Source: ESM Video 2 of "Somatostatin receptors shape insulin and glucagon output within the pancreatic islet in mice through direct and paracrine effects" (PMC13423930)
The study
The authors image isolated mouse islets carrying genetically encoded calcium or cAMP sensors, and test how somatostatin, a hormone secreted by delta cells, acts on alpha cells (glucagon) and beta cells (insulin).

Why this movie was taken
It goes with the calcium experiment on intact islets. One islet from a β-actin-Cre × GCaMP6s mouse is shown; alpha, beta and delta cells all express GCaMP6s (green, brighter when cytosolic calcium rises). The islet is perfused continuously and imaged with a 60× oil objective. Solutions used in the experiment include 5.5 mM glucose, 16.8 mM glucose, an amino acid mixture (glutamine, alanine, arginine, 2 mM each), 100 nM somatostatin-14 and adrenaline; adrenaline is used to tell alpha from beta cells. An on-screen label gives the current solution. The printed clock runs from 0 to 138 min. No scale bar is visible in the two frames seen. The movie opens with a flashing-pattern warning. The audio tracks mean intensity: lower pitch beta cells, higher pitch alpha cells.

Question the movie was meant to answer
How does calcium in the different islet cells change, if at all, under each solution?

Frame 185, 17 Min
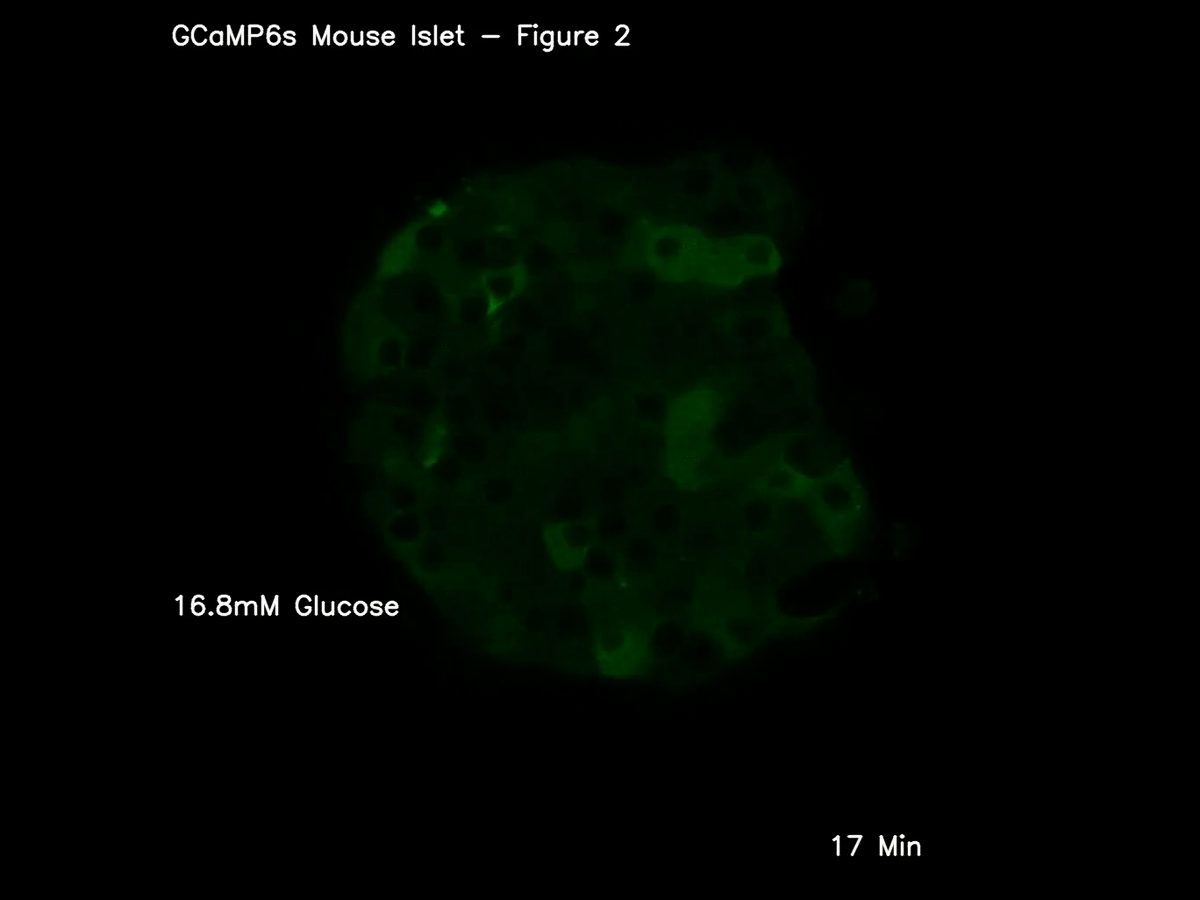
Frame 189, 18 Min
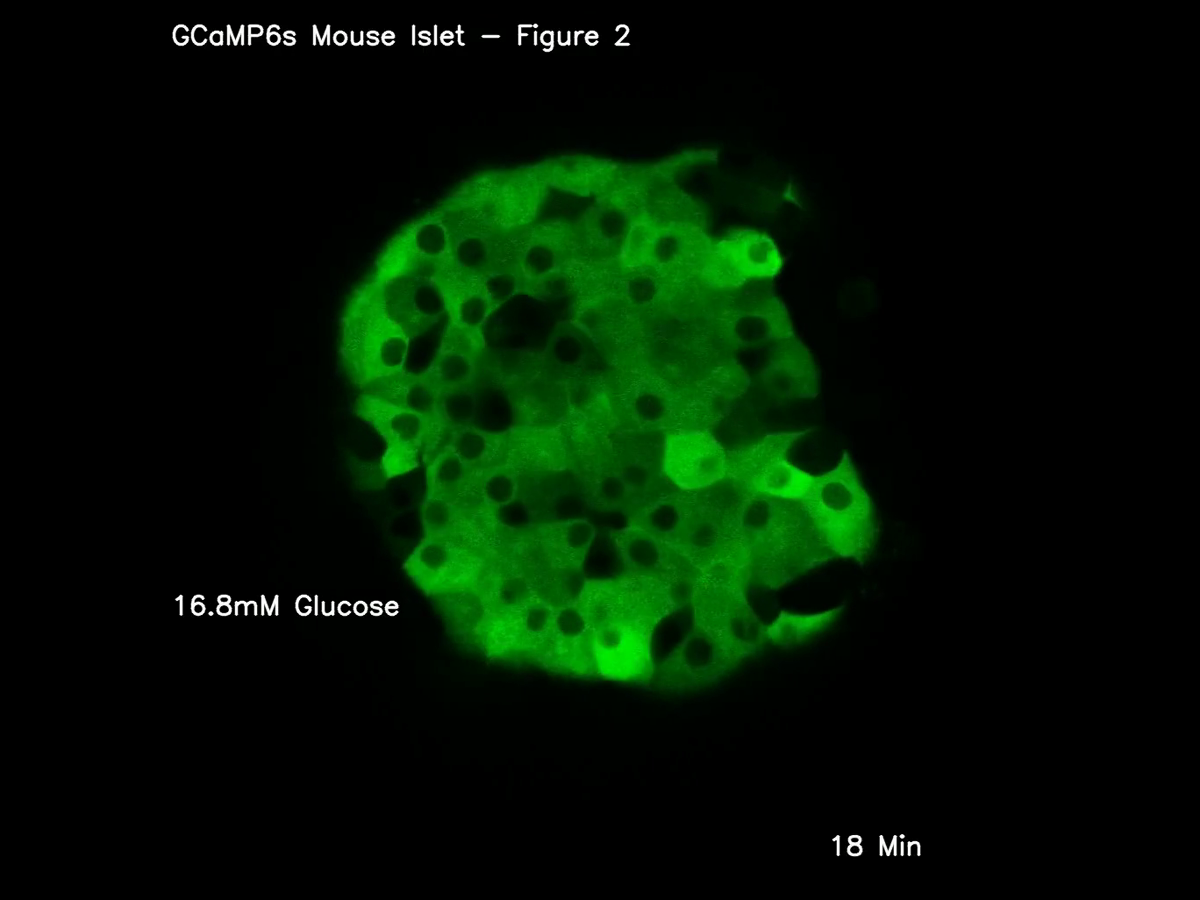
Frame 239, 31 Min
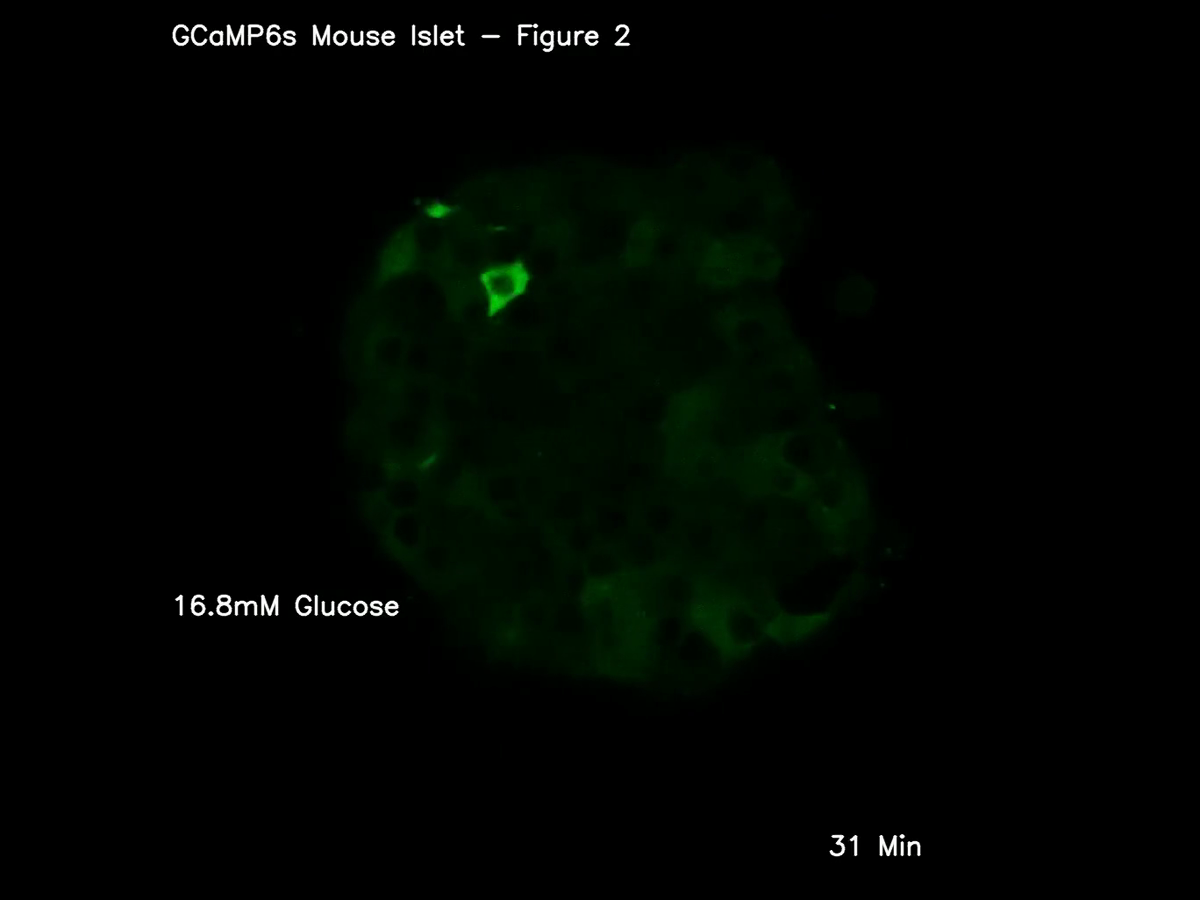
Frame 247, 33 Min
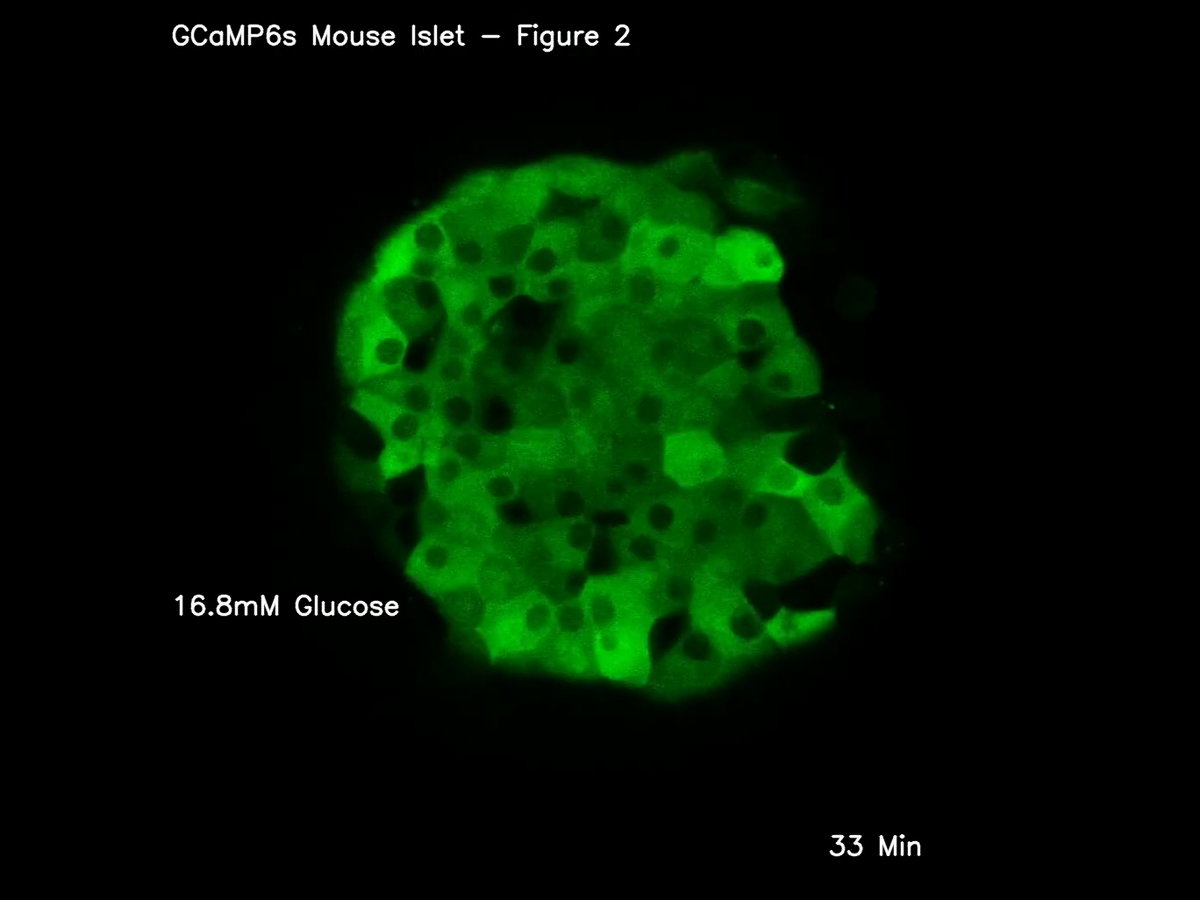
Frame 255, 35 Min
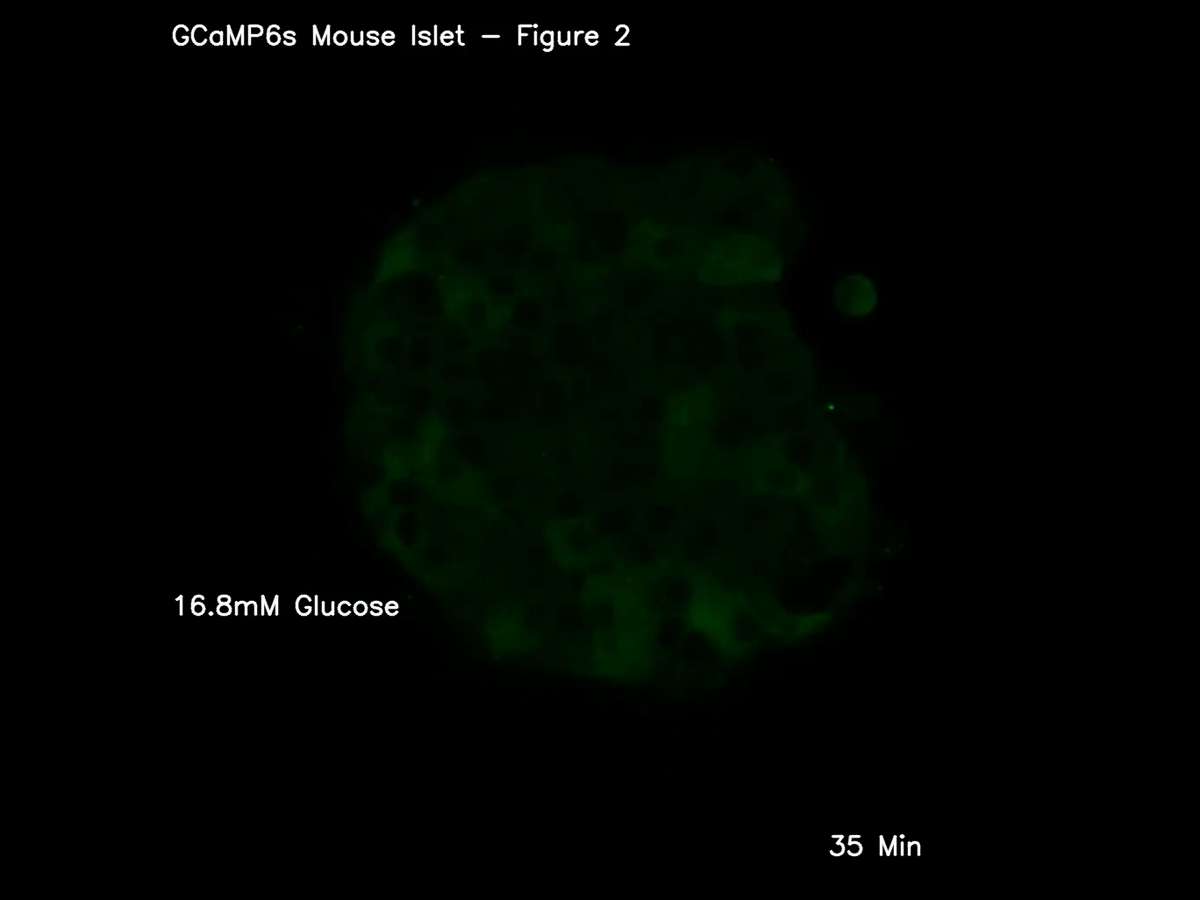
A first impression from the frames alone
A process-bearing cell is active mainly outside beta-cell active phases and matches no standard islet cell type. Seen: this cell flares as presumed beta cells fall, are quiet, or are just starting to rise (about 16, 22, 26, 31, 34, late 35, 38-39 and 93-95 min). At the high points near 33 and 37 min it is a dark profile. It stays dark through the sustained amino acid plateau (42-92 min). It reappears after amino acid withdrawal and at rest (132 and 138 min). At 31, 39 and 95 min the soma, fragments along the process and the margin spot light together, so they look like one cell. It stays silent in some troughs (24.5 and 35 min), so it is permitted by beta-cell quiet rather than strictly antiphase. Knowledge: delta cells are electrically coupled to beta cells and would be expected to fire with them. Alpha cells should respond strongly to adrenaline, and this cell shows only brief faint flashes at 113 and 121 min. Islet pericytes contract to adrenergic input and are inhibited by adenosine derived from ATP co-released with insulin. That fits the beta-linked silence but makes the weak adrenaline response awkward. Inference: an inhibitory beta-cell product (adenosine, GABA, serotonin, zinc) or somatostatin may gate a perivascular, glial (Schwann), macrophage or atypical delta cell.

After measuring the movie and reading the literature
A probable delta cell, masked by brighter neighbours
One neuron-shaped cell in a mouse islet flashes on an irregular schedule that shows no clear link to its insulin-cell neighbours, whose glow hides it when they are bright; it is probably, though not proven to be, an ordinary delta (somatostatin) cell.

First the limits: this is one cell in one islet, over about six beta cycles, with no somatostatin stain, so identity and cause are untested. What I can test is the timing, and the proposed beta-linked silence is not supported.

The cell is real. Its triangular body and a distant spot on the islet rim switch together (r=0.94 over 60 frames, against at most 0.36 for shifted traces), and at 93-95 min the process is visible. They are very likely one cell.

The first reader saw it beside brighter cells. When beta cells light up, an equally bright cell vanishes among them. I compared its cytoplasm with its own dark nucleus and subtracted residual glow. It is then on in 44 of 60 frames: 12/21 at low beta calcium, 17/19 at middle and 15/20 at high. Of 13 off frames, 7 are at low beta and 4 at high. Correlation with beta is -0.09 (p=0.24). The same kind of measure, uncorrected, tracks beta calcium in 33 other cells (median r 0.90), so it can detect beta-locked activity.

Some results point the other way. Mean signal is lowest at high beta, the sign of the correlation depends on the glow coefficient, and the brightest flares come in or after beta falls. None of this beats the shifted-trace null, but weak anti-phase is not excluded.

Nor is the cell dark throughout the amino acid plateau. By eye the whole triangle is dark in about 8 of 37 sampled frames; in the others only its nucleus is dark. My trace gives higher on-fractions, probably too high, since it scores the dark 42-44 min frames as on. The cell also glows at 5.5 mM glucose. In adrenaline its process stays dim apart from three brief flashes.

This profile suits a delta cell. Mouse delta cells have filopodia-like processes with spiking calcium and fire uncoordinated at rest, and amino acids stimulate them. Reported beta-delta coupling sits less well. Video 5, the one other intact GCaMP islet examined, has process-bearing cells flashing at 5.5 mM, but beta phase could not be tested there.

The source paper says delta cells carry the sensor; the figures I opened plot only alpha and beta cells. ESM Fig. 1, from this islet, shows beta glow contaminating neighbours. I did not read the Discussion.

Conclusion: probably an ordinary delta cell made to look beta-gated by masking. Low interest.

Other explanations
1. Delta or other cell with genuine weak anti-phase to beta, about 12%. For: brightest flares at beta falls; mean excess lowest at high beta; r negative at coefficients of 0.2 or more. Against: 7 of 13 OFF frames are at low beta and 15/20 high-beta frames are ON; no lag beats the null.
2. Non-endocrine cell (pericyte, Schwann, macrophage), about 15%, about half of that gated by a beta product as the first reader proposed. For: process to the margin; no stain excludes it. Against gating: ON at most high-beta frames and visible in most plateau frames. Against a pericyte: little adrenaline response in the process (soma not measured).
3. Alpha cell, about 6%. For: amino acid activity; brief adrenaline flashes. Against: the steady adrenaline responders beside it have different outlines; mean corrected alpha signal in this islet is flat in 16.8 mM glucose alone, where this cell is active.
4. Focus or splice artefact, under 2%. Against: soma and distant spot switch together while neighbours stay registered. Focus drift after 42 min does limit later values.

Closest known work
Nearest opened: PMC6697679 (passages), Arrojo e Drigo 2019. Same: delta-cell process, spiking calcium, uncoordinated firing in basal conditions. Differs: in vivo, identified delta cells, glucose synchronises delta cells, beta phase not in the passages read. It cites Nadal 1999, asynchronicity between identified alpha, beta and delta cells in intact mouse islets, which by title is the nearest match; NOT opened.
PMC7909827 (passages): review; neuron-like shape, amino acids stimulate somatostatin.
PMC11599053 (passages): beta-delta coupling; a small subset of delta cells oscillates spontaneously at 1 mM glucose.
PMC5767697 (abstract only): electrical coupling; would predict in-phase firing.
PMC9259887 (abstract only): islet pericytes; no calcium pattern compared.
PMC13423930: source, opened in part.
Left as new: at most one unstained cell's timing against beta oscillations across glucose, amino acids, somatostatin and adrenaline.

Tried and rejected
Raw brightness against beta: r=+0.28, contaminated by glow. Uncorrected ring minus nucleus: r=+0.29, still contaminated; replaced by lower-envelope correction, with the coefficient range reported because the sign changes. Spot minus annulus over-subtracts at beta peaks. Lagged correlation and beta slope: nothing beyond the shifted null. The adrenaline-lit object at about (525,310) was considered as the same cell; judged by eye a neighbour. Phase test in Video 5 not possible. Not run: staining, a refit of bleed-through after focus drift, a blinded plateau score, odd-numbered frames.

